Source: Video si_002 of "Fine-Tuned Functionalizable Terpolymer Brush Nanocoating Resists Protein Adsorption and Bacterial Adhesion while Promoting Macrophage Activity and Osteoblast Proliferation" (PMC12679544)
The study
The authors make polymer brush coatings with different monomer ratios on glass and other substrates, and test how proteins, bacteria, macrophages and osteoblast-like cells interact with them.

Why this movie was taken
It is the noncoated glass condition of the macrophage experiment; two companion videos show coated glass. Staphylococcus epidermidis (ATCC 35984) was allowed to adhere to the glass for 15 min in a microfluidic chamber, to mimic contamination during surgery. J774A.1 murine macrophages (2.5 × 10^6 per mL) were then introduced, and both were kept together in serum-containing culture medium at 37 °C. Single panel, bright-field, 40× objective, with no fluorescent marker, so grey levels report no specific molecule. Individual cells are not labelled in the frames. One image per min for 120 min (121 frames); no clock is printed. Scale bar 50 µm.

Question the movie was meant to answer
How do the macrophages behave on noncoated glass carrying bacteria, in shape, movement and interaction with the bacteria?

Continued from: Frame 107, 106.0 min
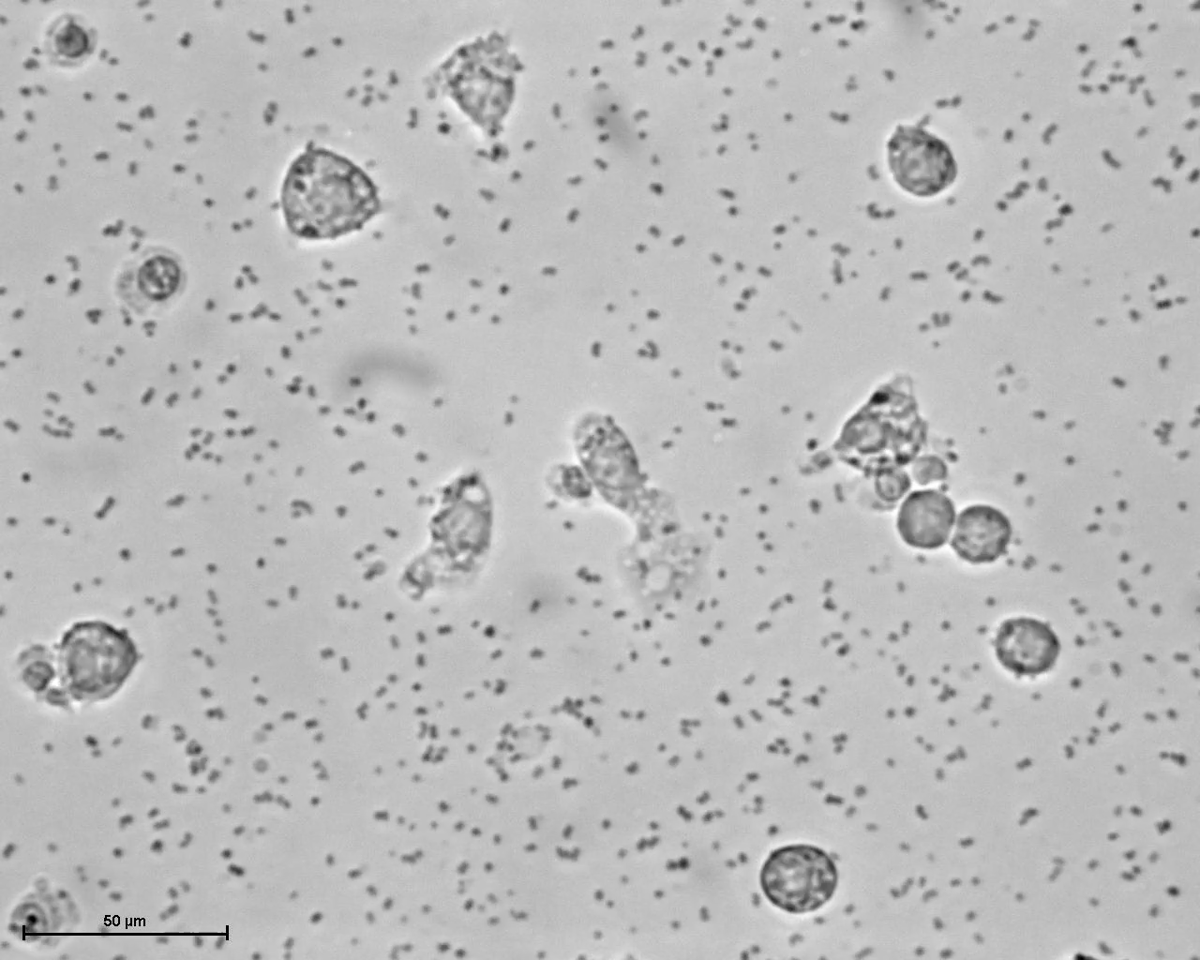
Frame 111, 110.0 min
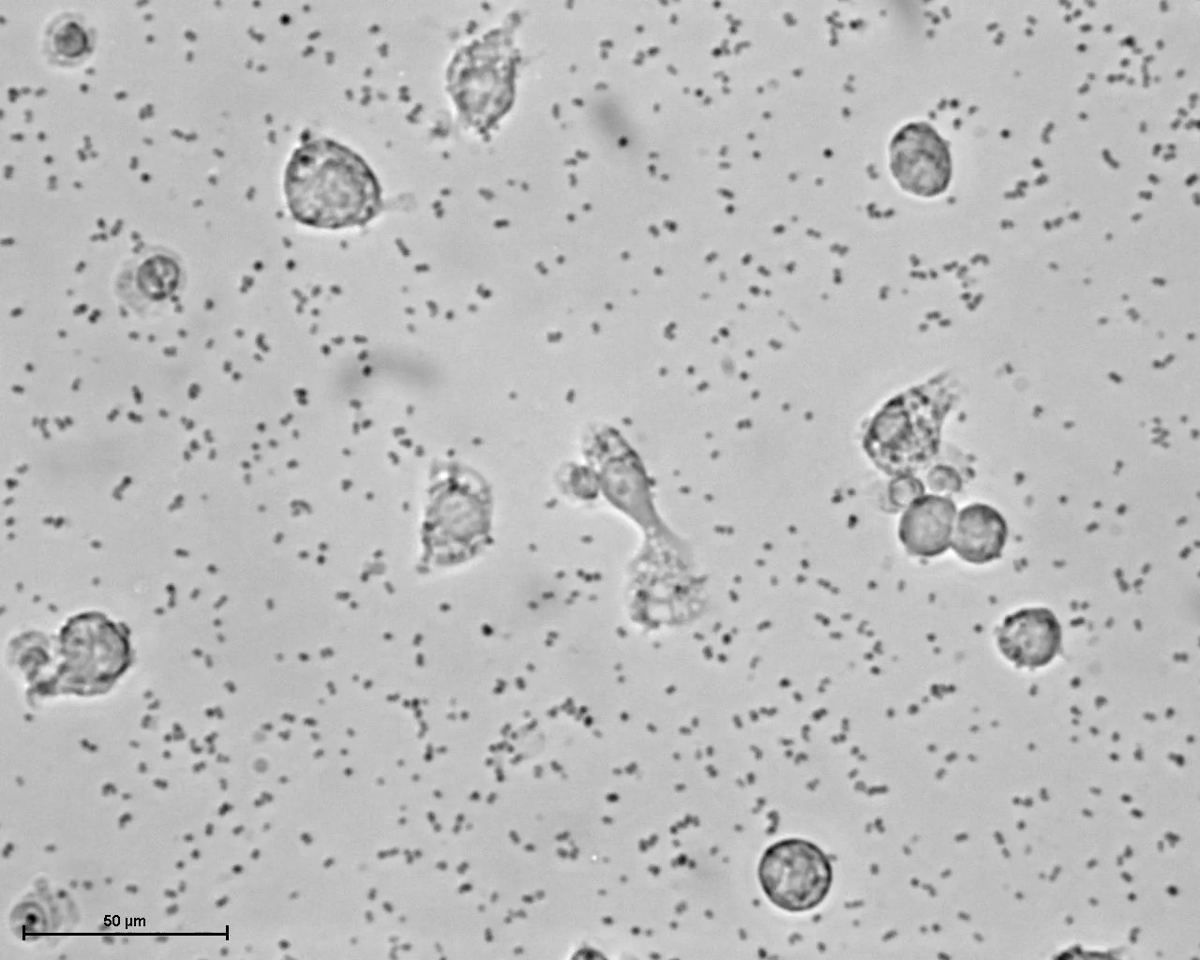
The central macrophage keeps its new axis and gains a little more ground, but is now stretched rather than freely crawling. Its veil thickens and fans sideways by 108 min, then narrows to a granular foot by 109–110 min. The neck is drawn into a smooth, narrow strand while the cell body follows about 5 µm. Contraction is probably pulling the body toward an anchored front against drag from a rear that still carries the granular body. At 108 min the front reaches where cocci lay a minute earlier, and dark grains appear in it; these could be cocci beneath or inside it, or vesicles.

The neighbour resorbs its process into a broad, ragged base without advancing. The cluster macrophage loses its pointed process by 108 min, shifts about 6 µm, and spreads a veil away from the damaged bodies by 110 min. The bodies move with it, still outside. Its dense edge spot fades as it reshapes, favouring a fold. The lower-left cell extends a curved process beneath its ragged body, without enclosing it. Cocci remain abundant, with no resolved uptake.

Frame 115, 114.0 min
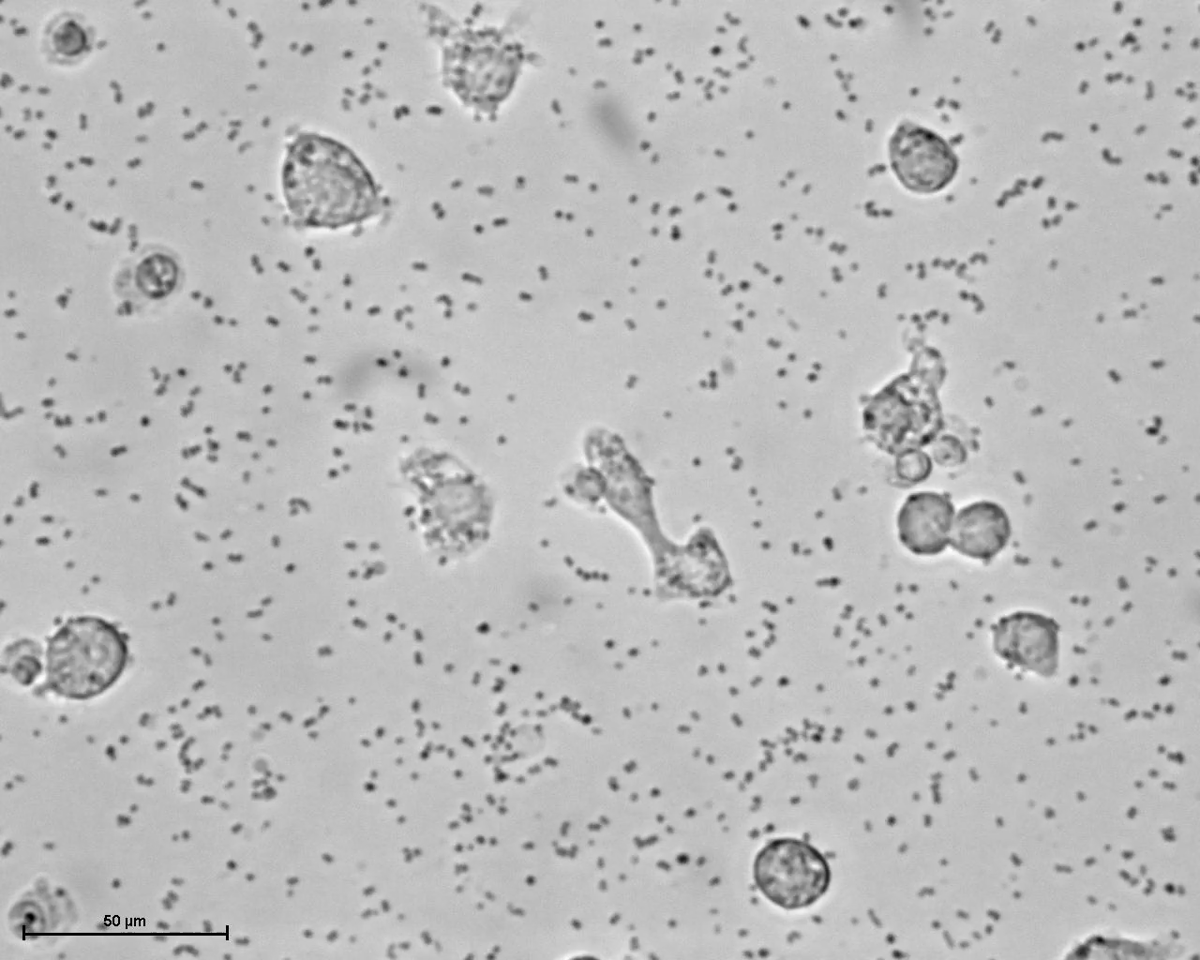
The central macrophage swings its front sideways instead of pulling its body onward, so the front was less firmly anchored than I suggested at 110 min. The foot throws a thin, vesicle-rich fan to one side by 111 min, then gathers it in from 112 min into a compact, ruffled foot. The neck bends but the body hardly moves; probably actin re-aimed the edge, then contraction drew in the weakly held sheet.

The cluster macrophage gains about 5 µm away from the smooth cells. Its veil thickens into a vesicle-bearing lobe by 113 min, and both damaged bodies move with it, opening a gap from the smooth cells. This supports binding and towing, since both remain outside.

The lower-left cell withdraws its curved process and rounds, with its ragged body still attached. The neighbour spreads a jagged veil and the uppermost cell new arms, without clear travel. The mostly round macrophage below the cluster, which was briefly pointed at about 13–22 min, turns angular again by 114 min, perhaps gripping once more. At the lower edge a spiky, granular macrophage margin comes back into view from 112 min. Cocci remain abundant, with no resolved uptake.

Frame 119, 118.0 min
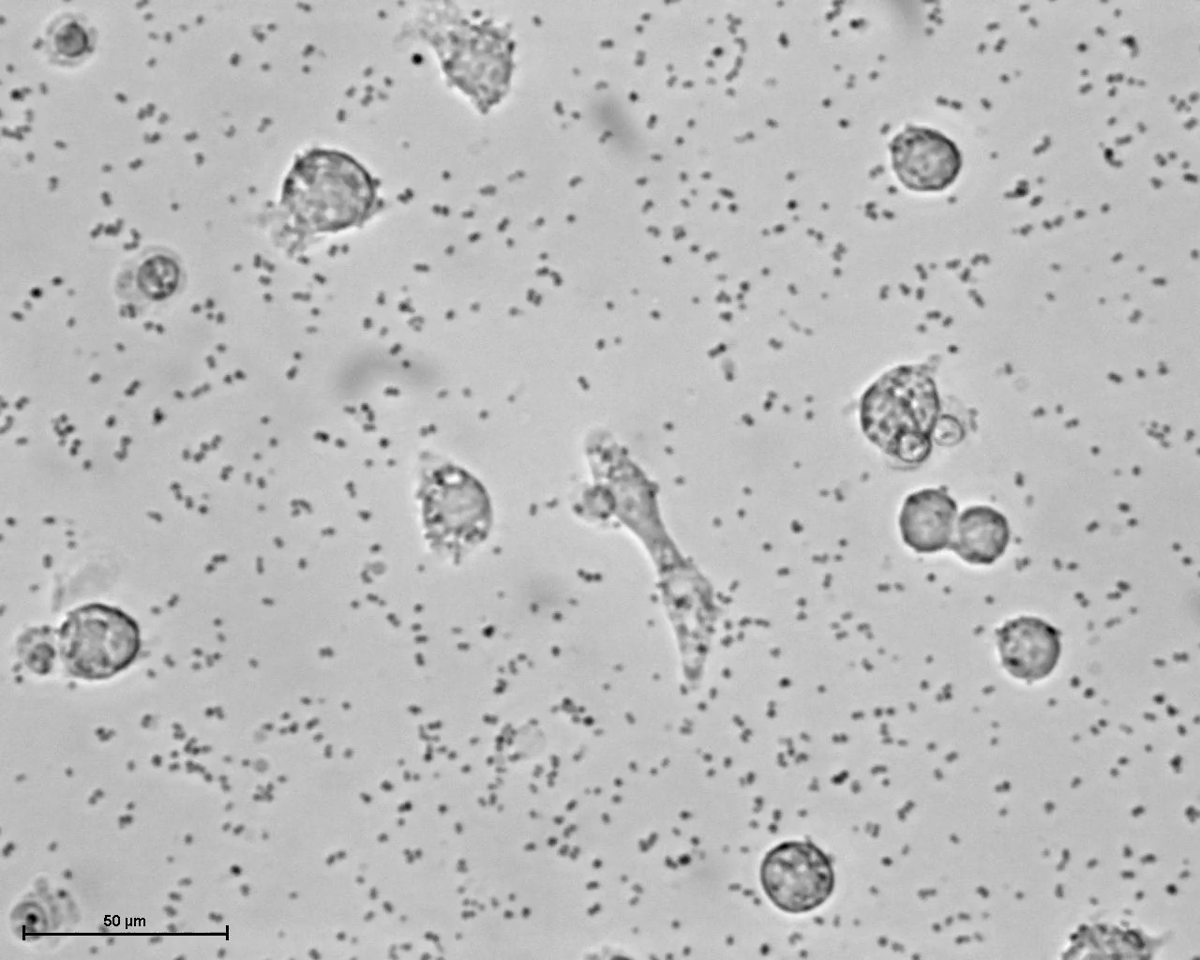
The central macrophage re-aims its front along its neck and stretches further, so the sideways swing at 114 min was a brief detour. The compact foot opens into a thin, vesicle-rich veil by 116 min, becomes lobed by 117 min, then narrows to a point by 118 min, about 20 µm beyond the old foot. The neck fills out as vesicles and cytoplasm occupy it, but the rear and granular body barely move: probably actin extends the front faster than rear adhesions release. Cocci lie against its flank, without resolved uptake.

The cluster macrophage withdraws its lobe by 118 min and rounds up over the pale body, whose ring remains visible; earlier covering reversed, so overlap is likelier than engulfment. The macrophage below it rounds again, so its renewed grip failed.

The lower-left cell shifts about 5 µm with its ragged body and raises a faint veil. The late-spreading cell rounds, then pushes a veil out on a new side from 117 min, while the neighbour compacts. The granular, spiky macrophage at the lower edge advances further into view. Cocci remain abundant.

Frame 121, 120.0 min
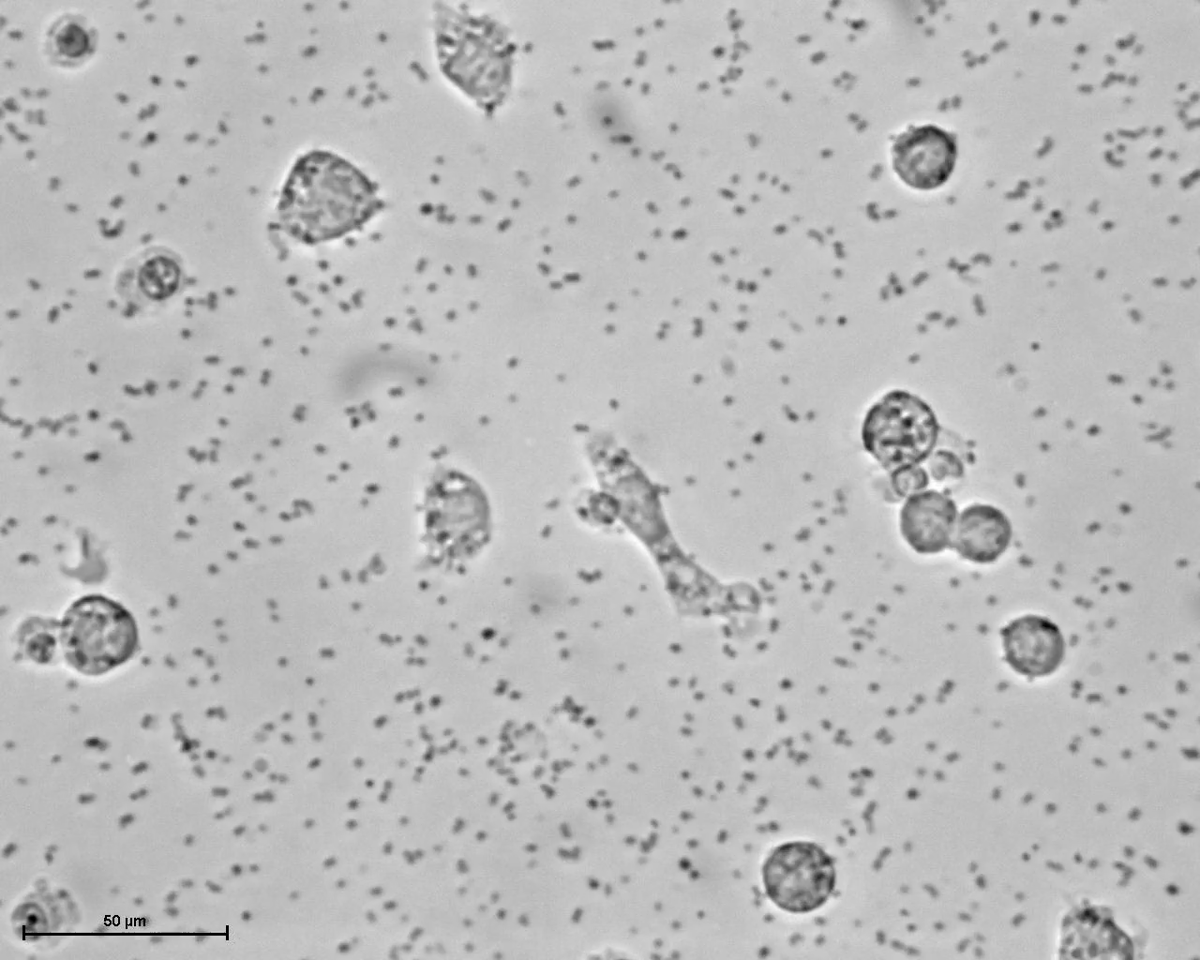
The pale body reappears outside the cluster macrophage by 119 min, so the overlap at 118 min was again not engulfment. The macrophage rounds and shifts about 4 µm toward the smooth cells, and the pale body moves about 7 µm to touch one of them, closing the gap opened by 114 min. Probably it is towed or pushed on a sticky contact.

The central macrophage drops its pointed tip within a minute, pulling in about 15 µm. It then turns its front toward one side and ends with a rounded lobe and a faint veil, while its body and granular body hardly move, which fits a weakly anchored front. The lower-left cell's veil condenses into a small crescent apart from the cell body, perhaps a folded sheet or a shed fragment. The late-spreading cell withdraws its veil and turns angular. The granular macrophage at the lower edge pushes clearly into view.

Over two hours on bare glass, some macrophages spread, probe and repolarise repeatedly, but travel little and stay uncoordinated, while others remain round. Countable cocci stay near 13–14 per 1000 µm² of free glass overall, but they thin by about a fifth in the central zone crossed by the central cell and its neighbour, and gather in the lower field. The thinning could be unseen uptake, or cocci knocked loose and redistributed, since many shift position every minute; no uptake was resolved here.

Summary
Macrophages on bare glass push out sheets, probably by actin assembly, and grip, contract and re-aim them. Their adhesion is enough for spreading and elongation, but is probably too weak or uneven for most sheets to become travel. At 0 min nearly all are round among attached cocci; one at the lower edge already has a sheet, then withdraws and leaves by about 10 min. From 3–11 min a few more spread, led by the central cell. By 20 min its two arms span nearly 80 µm, but by 37 min it is compact again. The uppermost, lower-left and neighbouring cells repeat such cycles, and the large cell below the uppermost one joins only at 87–92 min. From 12 min onward the cluster macrophage repeatedly contacts, tows and releases damaged bodies without engulfing them. At 75–77 and 97–110 min some cells advance briefly, a few µm at a time. At 120 min the central cell is stretched, others are angular, several stay round, and a spiky cell has entered at the lower edge. Cocci remain abundant throughout.

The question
The movie answers partly. Shape and movement are clear: macrophages on bare glass range from persistently round (the smooth pair) to repeatedly spreading, as 0, 37, 86, 106 and 120 min show. Movement is mostly local and reversible; between 0 and 120 min the uppermost cell and the central cell's neighbour each end only about 20 µm from where they began. In the two coated-glass companion videos most macrophages stay round, shift and bunch together, with only rare spread sheets and far fewer attached particles, so frequent spreading goes with bare glass here; one field each cannot separate the coating from the bacterial load. Interaction with bacteria is not settled. Sheets reach among cocci and cocci touch cell margins (106–120 min), but no coccus was followed inside. Countable cocci stay near 13–14 per 1000 µm² overall, with a fall of about a fifth in the central zone and a rise in the lower field. J774A.1 cells can take up staphylococci from glass in 120 min (PMC3716708), so uptake cannot be excluded without a marker.

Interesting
1. The central zone, where the central cell and its neighbour work, thins from about 14 to 12 cocci per 1000 µm², gradually from about 30 min. Several macrophages also look grainier at 120 than at 0 min. This could be unseen uptake, but cocci shift every minute, free cocci also look darker late, and a cell that stayed round is grainier too, so confidence is low. Test with pH-sensitive labelled bacteria and cytochalasin D.

2. Cocci gather around a pale disc in the lower field, with only a few beside it at 0 min but ringed by about 70 min. The disc may be a cell remnant that traps loosely held cocci, or local division may be responsible; attached objects also become larger overall, which fits clumping, division or a focus change. The gathering is fairly certain, its cause is not. Test by tracking cocci at shorter intervals, adding remnants, and using a membrane stain.

3. The damaged bodies stay attached and are towed, yet remain outside. They may carry too weak an "eat-me" signal, or occupy macrophages that could otherwise hunt cocci. Towing is likely; distraction is a guess. Test with annexin V and a viability dye, and by removing dead cells beforehand.

